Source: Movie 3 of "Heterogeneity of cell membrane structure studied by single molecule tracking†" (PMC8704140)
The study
The authors track single fluorescently labelled membrane proteins by TIRF microscopy, which lights only the membrane close to the coverslip, and use their movement to map local membrane viscosity in cell lines, primary cells and heart slices.

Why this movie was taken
Chemically fixed cells were filmed to measure localisation and tracking error. This is a cultured HL1 cell (a cardiac muscle line) treated with 1% paraformaldehyde. Its natural M2 muscarinic acetylcholine receptors carry the tight-binding fluorescent ligand Cy3B-telenzepine, so small bright spots are labelled receptors. The dye bleaches over time (about 0.19 per s in the paper's HL1 recordings). Single panel; colours are false colours, with no key in the frames. Imaged at 20 frames per second, 23 °C. Scale bar 5 µm. The first frame has a clock (0 s); the last has none and may be a computed map, not a camera image, though the paper does not say so for this movie.

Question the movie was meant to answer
How do labelled receptors behave across the cell surface after paraformaldehyde treatment?

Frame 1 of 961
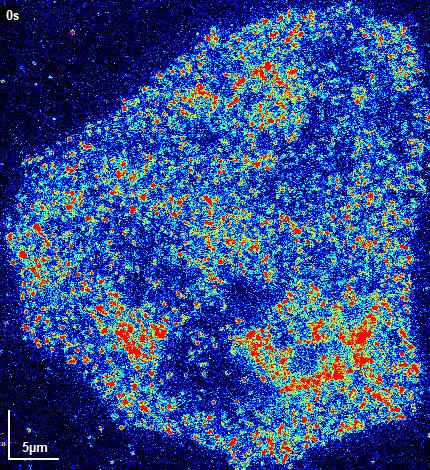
The basal membrane of this cardiac HL1 cell carries its own M2 muscarinic receptors, G-protein-coupled receptors that normally answer acetylcholine by activating Gi/o, lowering cAMP and, in atrial cells, opening potassium channels that slow the beat. Here the receptors are occupied by Cy3B-telenzepine, an antagonist, so they are tagged without being activated. In living membranes such receptors diffuse laterally through the lipid, and their speed reports local viscosity. Paraformaldehyde crosslinks amines, mainly on proteins, and should tether receptors to their neighbours while leaving lipids largely fluid. The experiment asks how completely it stops them, since any apparent movement of a fixed receptor sets the tracking error.

At time zero little dye has bleached, and receptors are dense across the whole footprint, often too crowded to separate, while only scattered spots, probably ligand stuck to glass, lie outside it. Their distribution is uneven: crowded patches and bands border sparse zones. Because TIRF excites only the closest membrane, sparse zones may be membrane lifted off the glass rather than receptor-poor, and bright bands may be tight adhesion, folds or true clusters. One frame cannot show whether the receptors are immobile; that needs spots to hold position until they bleach.

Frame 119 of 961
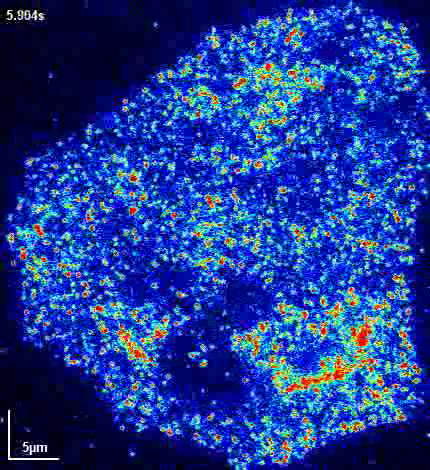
The labelled receptors are going dark slowly while their arrangement hardly changes. Over 5.9 s the signal above the glass background falls by only about a sixth on the false-colour scale. At 0.19 per s, only about a third of the dyes should survive, so bleaching is probably slower in this fixed cell, unless the display scaling hides part of the loss. The fading still probably reflects lost dye rather than lost receptor.

The cell edge, the V-shaped patch on one side of the sparse zone and the curved band on the other stay in place, thinning without spreading. About a fifth of the distinct spots hold position to within 0.2 µm at every check, where chance would give about 1%. An M2 receptor in a living HL1 cell diffuses at about 0.13 µm² per s (PMC3605596) and would wander about 1.7 µm in this time, so crosslinking is probably holding many receptors. The stable bands are weaker evidence, since membrane folds or close contact would keep them bright even if receptors moved through. Between them, many dimmer spots change from second to second; blinking, noise, bleaching and a residual mobile fraction all remain possible.

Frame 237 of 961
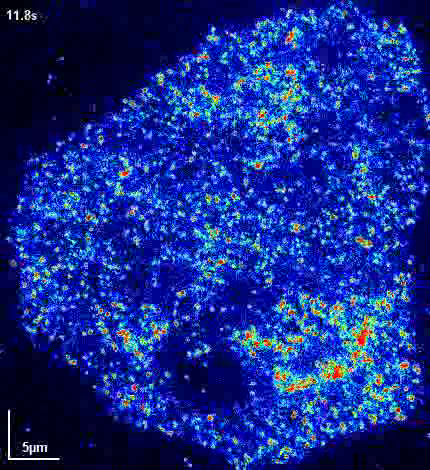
Receptor labels keep going dark while the membrane pattern holds, and individual spots now give direct evidence of tethering. Near the left flank, a bright receptor spot stays in place throughout these 5.9 s, while a freely diffusing receptor would probably have wandered more than a micrometre. Its brightness suggests several labels within one unresolved spot, so it may not represent single receptors. Above it, an elongated pair also stays put: one member fades by about 10 s while the other keeps its position to within about 0.2 µm, as bleaching of tethered labels would produce.

The V-shaped patch fades most, losing about a fifth of its signal against about an eighth for the whole footprint. The curved band breaks into separate bright segments without widening, as dye loss in place would produce. About a quarter of distinct spots hold their positions throughout, but many dimmer ones do not, so fixation may have left a mobile fraction.

Loss at about 0.02 per s on the display is far slower than the assumed rate, and little of the signal is now clipped, so bleaching itself is probably slower here.

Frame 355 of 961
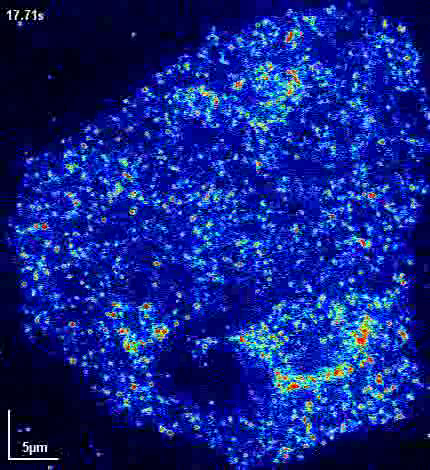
The fixed membrane is holding a set of its receptors in place, and the evidence no longer rests on one unusually bright cluster. In the sparser membrane above the curved band, several spots, some only moderately bright, keep their positions and mutual spacing to within about 0.2 µm for 5.9 s, whereas free diffusion would typically carry each more than 1 µm. Across the whole cell about three in ten distinct spots do so, where chance would give about 1%. Probably paraformaldehyde has crosslinked these receptors to neighbouring proteins or the cortical skeleton, although some could already have been confined before fixation.

Signals also weaken without spreading. One spot fades and returns at the same site, suggesting blinking or several labels in one immobile cluster. An elongated pair keeps both members lit and in place, one of them dimming only slightly.

The weak flicker between these spots is poor evidence for a mobile fraction, so I would soften the earlier suggestion: blinking, noise and video compression could produce it too.

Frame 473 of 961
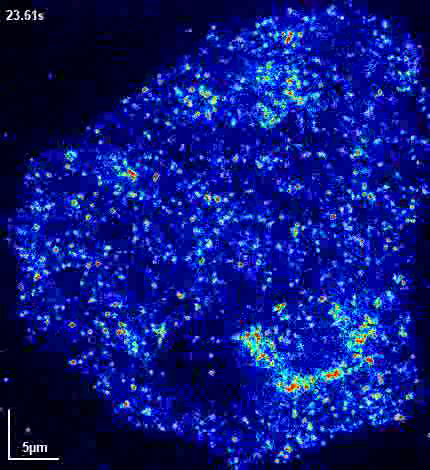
The fixed membrane keeps holding receptors in place while their labels switch off one at a time. In the sparse membrane above the curved band, one member of an elongated pair loses about a third of its signal within about 0.3 s near 20.6 s, while its partner stays equally bright and neither moves, as stepwise dye loss from tethered labels would produce. A brighter neighbour holds its position to within about 0.2 µm while dimming, and a moderately bright spot weakens and recovers at the same place, which fits blinking in a tethered group better than a receptor diffusing past. About three in ten distinct spots again stay put for the full 5.9 s.

The curved band and the membrane it encloses both lose about a tenth of their signal, so the band's outline persists without evidence that receptors are leaving the interior.

At 0.19 per s, only about 1% of dyes should survive 23.6 s, yet more than half of the displayed signal remains and hundreds of spots are distinct. Bleaching is therefore probably slower here than assumed, though the false-colour scale may not be proportional to light.

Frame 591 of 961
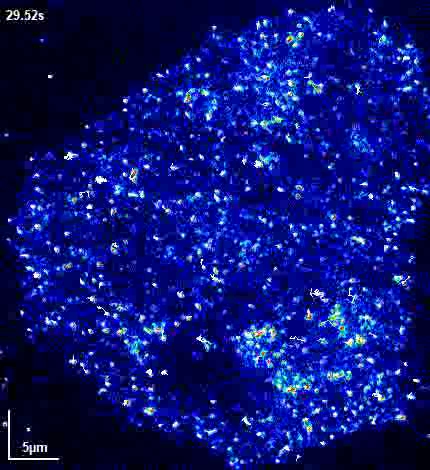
Most of the receptors distinct enough to follow look immobile, but a minority seem to be still diffusing in the fixed membrane. From about 25.7 s, traces are drawn over the spots, probably computed trajectories. Many are compact knots, including one at the cell margin and another below the dense patch on the far side of the cell from the curved band, which holds its place for about 3 s. A receptor spot in the central membrane keeps its position for all 5.9 s. A spot on the glass outside the cell, probably stuck ligand, also has a compact trace and shows roughly how much error an immobile dye produces.

By contrast, about one trace in eight spans 0.9 µm or more, and a few wander about 1 to 1.5 µm, in the membrane enclosed by the curved band and in the sparse zone beside it. This strengthens the case for the mobile fraction I had softened: paraformaldehyde crosslinks proteins, so receptors that miss a tether could still move through fluid lipid. False linking between blinking neighbours could lengthen traces near the crowded band. It is less likely in the sparse zone, although two labels are traced close together there at first.

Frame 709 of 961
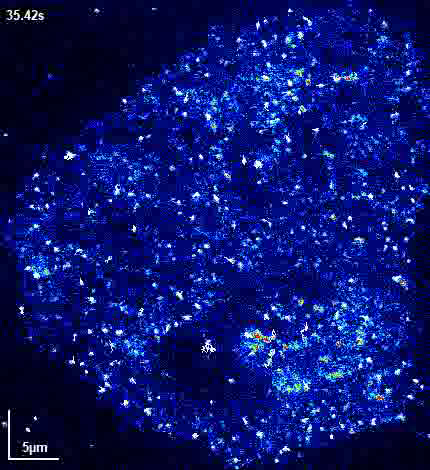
The fixed membrane still holds two receptor populations: most trackable receptors are tethered, while a minority keep moving until their dyes go dark. Two neighbouring spots below the dense patch on the far side of the cell from the curved band keep their positions and spacing to within about 0.2 µm for all 5.9 s, extending the 3 s hold noted before, and the one at the cell margin also stays put. Another near the left flank vanishes after about 33.4 s without first moving away, as expected from bleaching or blinking of an immobile label.

Beside that dense patch, by contrast, new traces spread over roughly 1.5 µm within about a second. That is fast enough for nearly free diffusion, so these receptors may have escaped crosslinking, although false links remain possible. Within the curved band, about four traces in ten span 0.9 µm or more when pooled with that mobile zone, against one in ten elsewhere.

The sparse zone looks intermediate. At 32.4 s two adjoining traces there span about 2 µm; one ends by 32.8 s, and the other grows from about 1.2 to 1.5 µm as a loose knot with little net travel. I would soften my reading of free diffusion there, because a slack tether or a small corral could explain it.

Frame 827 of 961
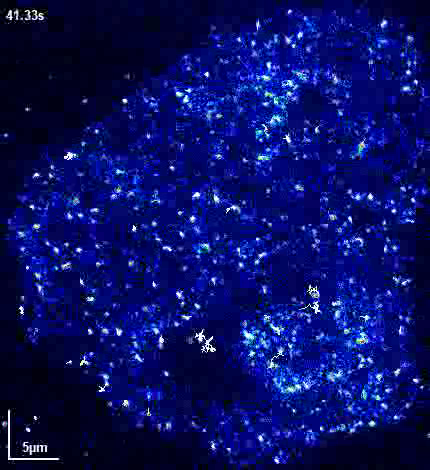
Most trackable receptors stay tethered, and the loose knot in the sparse zone beside the curved band now gains a second lobe. The knot hardly grows between about 36.4 and 38.2 s; from 38.4 to 39.6 s the trace then extends by about 1.2 µm. The receptor may be hopping between compartments of fluid membrane, which would argue against a fixed tether or closed corral. But false linking is a real alternative: a dim spot is already visible where the new lobe will form at 38.0 s, before the trace reaches it.

Elsewhere, a trace in the central membrane forms a loose knot about 2 µm wide between 36.4 and 38.4 s and ends within the next second, while new wandering traces appear in and above the membrane enclosed by the curved band. Crowding makes the latter less trustworthy.

In contrast, the cell-margin spot holds position. The neighbouring pair below the dense patch on the far side of the cell from the curved band goes dark, the brighter member by about 36.7 s and its partner by about 38.4 s, and neither visibly moves away first. Bleaching or prolonged blinking of tethered labels is therefore likelier than escape.

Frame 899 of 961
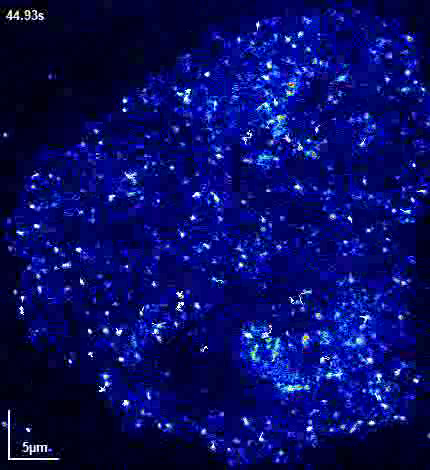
The fixed membrane still contains both receptor populations, and labels from each now drop out. The trace in the sparse zone beside the curved band ends at about 41.5 s without a further visible excursion, probably through bleaching, blinking or a tracking failure. A receptor spot is back close to the same place by about 44.4 s and draws a small trace by 44.9 s. It may be that label recovering or a different receptor, so continued confinement is unproven. The loose knot above the band spreads to about 2.5 µm by 43.3 s, then ends too.

Fresh wandering appears elsewhere: a central trace builds into a knot about 1.7 µm wide by 44.3 s and is gone 0.6 s later, and one beside the dense patch on the far side of the cell spans about 1.4 µm within 0.6 s. Such speed suits unfixed receptors, or false links.

By contrast, a spot just below that patch holds position throughout. One at the upper-left margin, held in place since tracing began at 25.7 s, stays fixed until 43.7 s, then goes dark by 44.1 s without first moving away, as a tethered label would.

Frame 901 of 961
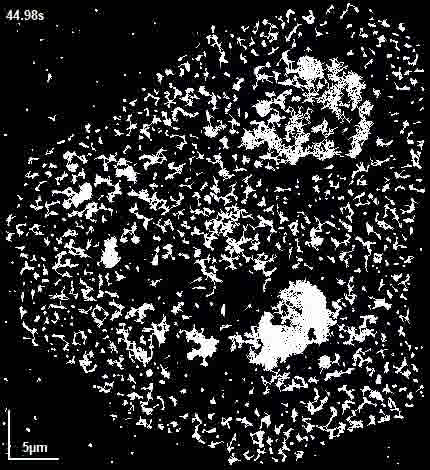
The receptors cannot have rearranged across the whole cell in 0.05 s; the raw signal has given way to a computed map, probably the trajectories accumulated since tracing began at 25.7 s. Over most of the footprint they are small, separate marks that cover only about a fifth of the membrane, as expected if most trackable receptors are tethered. Many are still longer than the dots that stuck ligand leaves on the glass.

The mobile receptors look concentrated in particular places. One region about 8 µm across, within the curved band, is almost completely filled, and a ring of filled patches about 12 µm across lies beside the dense patch on the far side of the cell. Smaller filled patches lie near the left flank and in the sparse zone, where the loose knot grew.

Crowding alone explains this poorly: the V-shaped patch and the curved band itself began brighter with label, yet carry mostly short, separate tracks. Live traces agree, since about a third of those in the two regions spanned 0.9 µm or more, against about a tenth elsewhere. Receptors there may have escaped crosslinking, perhaps where membrane has little protein skeleton beneath it, though nothing here reports the skeleton. False links could still lengthen some tracks. Without timing, the map cannot yield diffusion rates or membrane viscosity.

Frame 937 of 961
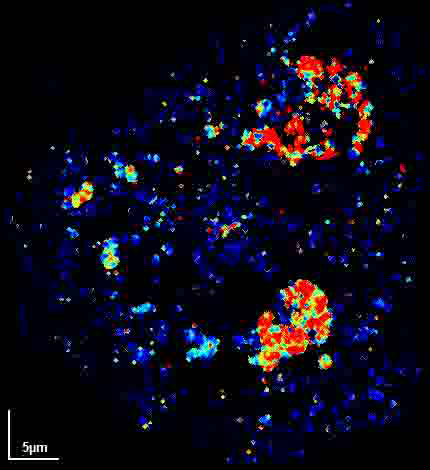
No receptor movement was recorded here: the trajectory map stays unchanged at 44.98 s, then a second computed map replaces it, summarising the same fixed membrane. It has no key, but it probably ranks local mobility. Other recordings from this study, in which traces wander over the whole cell, show the same sequence and end in intermediate to high scores almost everywhere.

Here, scores are low across most of the footprint, as expected where receptors are tethered. About three quarters of the highest-scoring membrane lies in two regions, one inside the curved band and the ring beside the dense patch on the far side of the cell. The patches near the left flank and in the sparse zone are intermediate.

Tracking density fits poorly. Sites where a compact trace sat for more than 8 s almost all score low, as do the label-rich V-shaped patch and the curved band itself, while widely spread trajectories score higher. A viscosity scale rising with value would rank the still receptors highest, the reverse of what is shown.

The map therefore supports incomplete fixation that is patchy over micrometres. In other cells, 1% paraformaldehyde alone left a membrane receptor diffusing (PMC5051640), whereas 4% immobilised 97% of one transmembrane protein (PMC6460894). Without a key, the scores give no diffusion rates.

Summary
HL1 cells carry M2 receptors, which normally inhibit adenylyl cyclase through Gi/o. Cy3B-telenzepine blocks and labels them without activating them. Paraformaldehyde links proteins but probably leaves lipids fluid, so receptors without a tether may still diffuse. At 0 s, receptors crowd the footprint in patches and bands. Through 23.6 s the signal fades slowly, keeping more than half its displayed value. In each 5.9 s interval, about two to three in ten distinct spots hold position to within 0.2 µm at every check, where chance would give about 1%. From about 25.7 s, drawn traces show many compact knots, while about one in eight spans 0.9 µm or more. By 44.9 s many spots remain, although several tethered labels have gone dark in place. Two computed maps follow. The first, of trajectories, is mostly short separate marks with a few filled regions. The second probably ranks local mobility: long-lived compact traces score low and widely spread trajectories score high.

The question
The movie answers it partly. After paraformaldehyde, most receptors that can be followed stay within a few tenths of a micrometre, often until their labels go dark, as crosslinking predicts (frames 119 to 473, and the compact traces from 591). Immobilisation is incomplete and probably patchy: wandering traces are about four times as frequent in two regions, one inside the curved band and a ring on the far side of the cell, as elsewhere (frames 591 to 937). In other cells, 1% paraformaldehyde alone also left a receptor mobile (PMC5051640). The exact mobile share cannot be counted by eye, since crowding, blinking and false links bias it, and the unlabelled maps give no diffusion rates. The tethered spots are therefore a better source of tracking error than the whole population.

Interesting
1. The high map scores concentrate in two regions about 8 and 12 µm across, although the V-shaped patch and the curved band began brighter with label and score low. Receptors in the two regions may have escaped crosslinking, perhaps where membrane has lifted from its protein skeleton; aldehydes can make membranes bleb (PMC13613478). Confidence that the regions differ is fairly high; the cause is uncertain. Test with a membrane dye, actin staining, sparser labelling and added glutaraldehyde.

2. One sparse-zone trace stays in a loose knot until about 38.4 s, then extends about 1.2 µm into a second lobe. The receptor may have hopped between fluid compartments, but a dim spot was already visible at the new site, so linking to another label is as likely. Confidence in a hop is low. Test with many sparse tracks, with actin disrupted before fixation.

3. The displayed signal falls at only about 0.02 to 0.03 per s, and spots remain numerous at 44.9 s, when the assumed rate leaves about 0.02% of dyes. Lower laser power, an effect of fixation or recovery of dark dyes could explain it, and the false-colour scale may not be proportional to light. Confidence that loss is slower than assumed is fairly high. Test by counting spots in raw data from fixed and live cells at matched laser power.

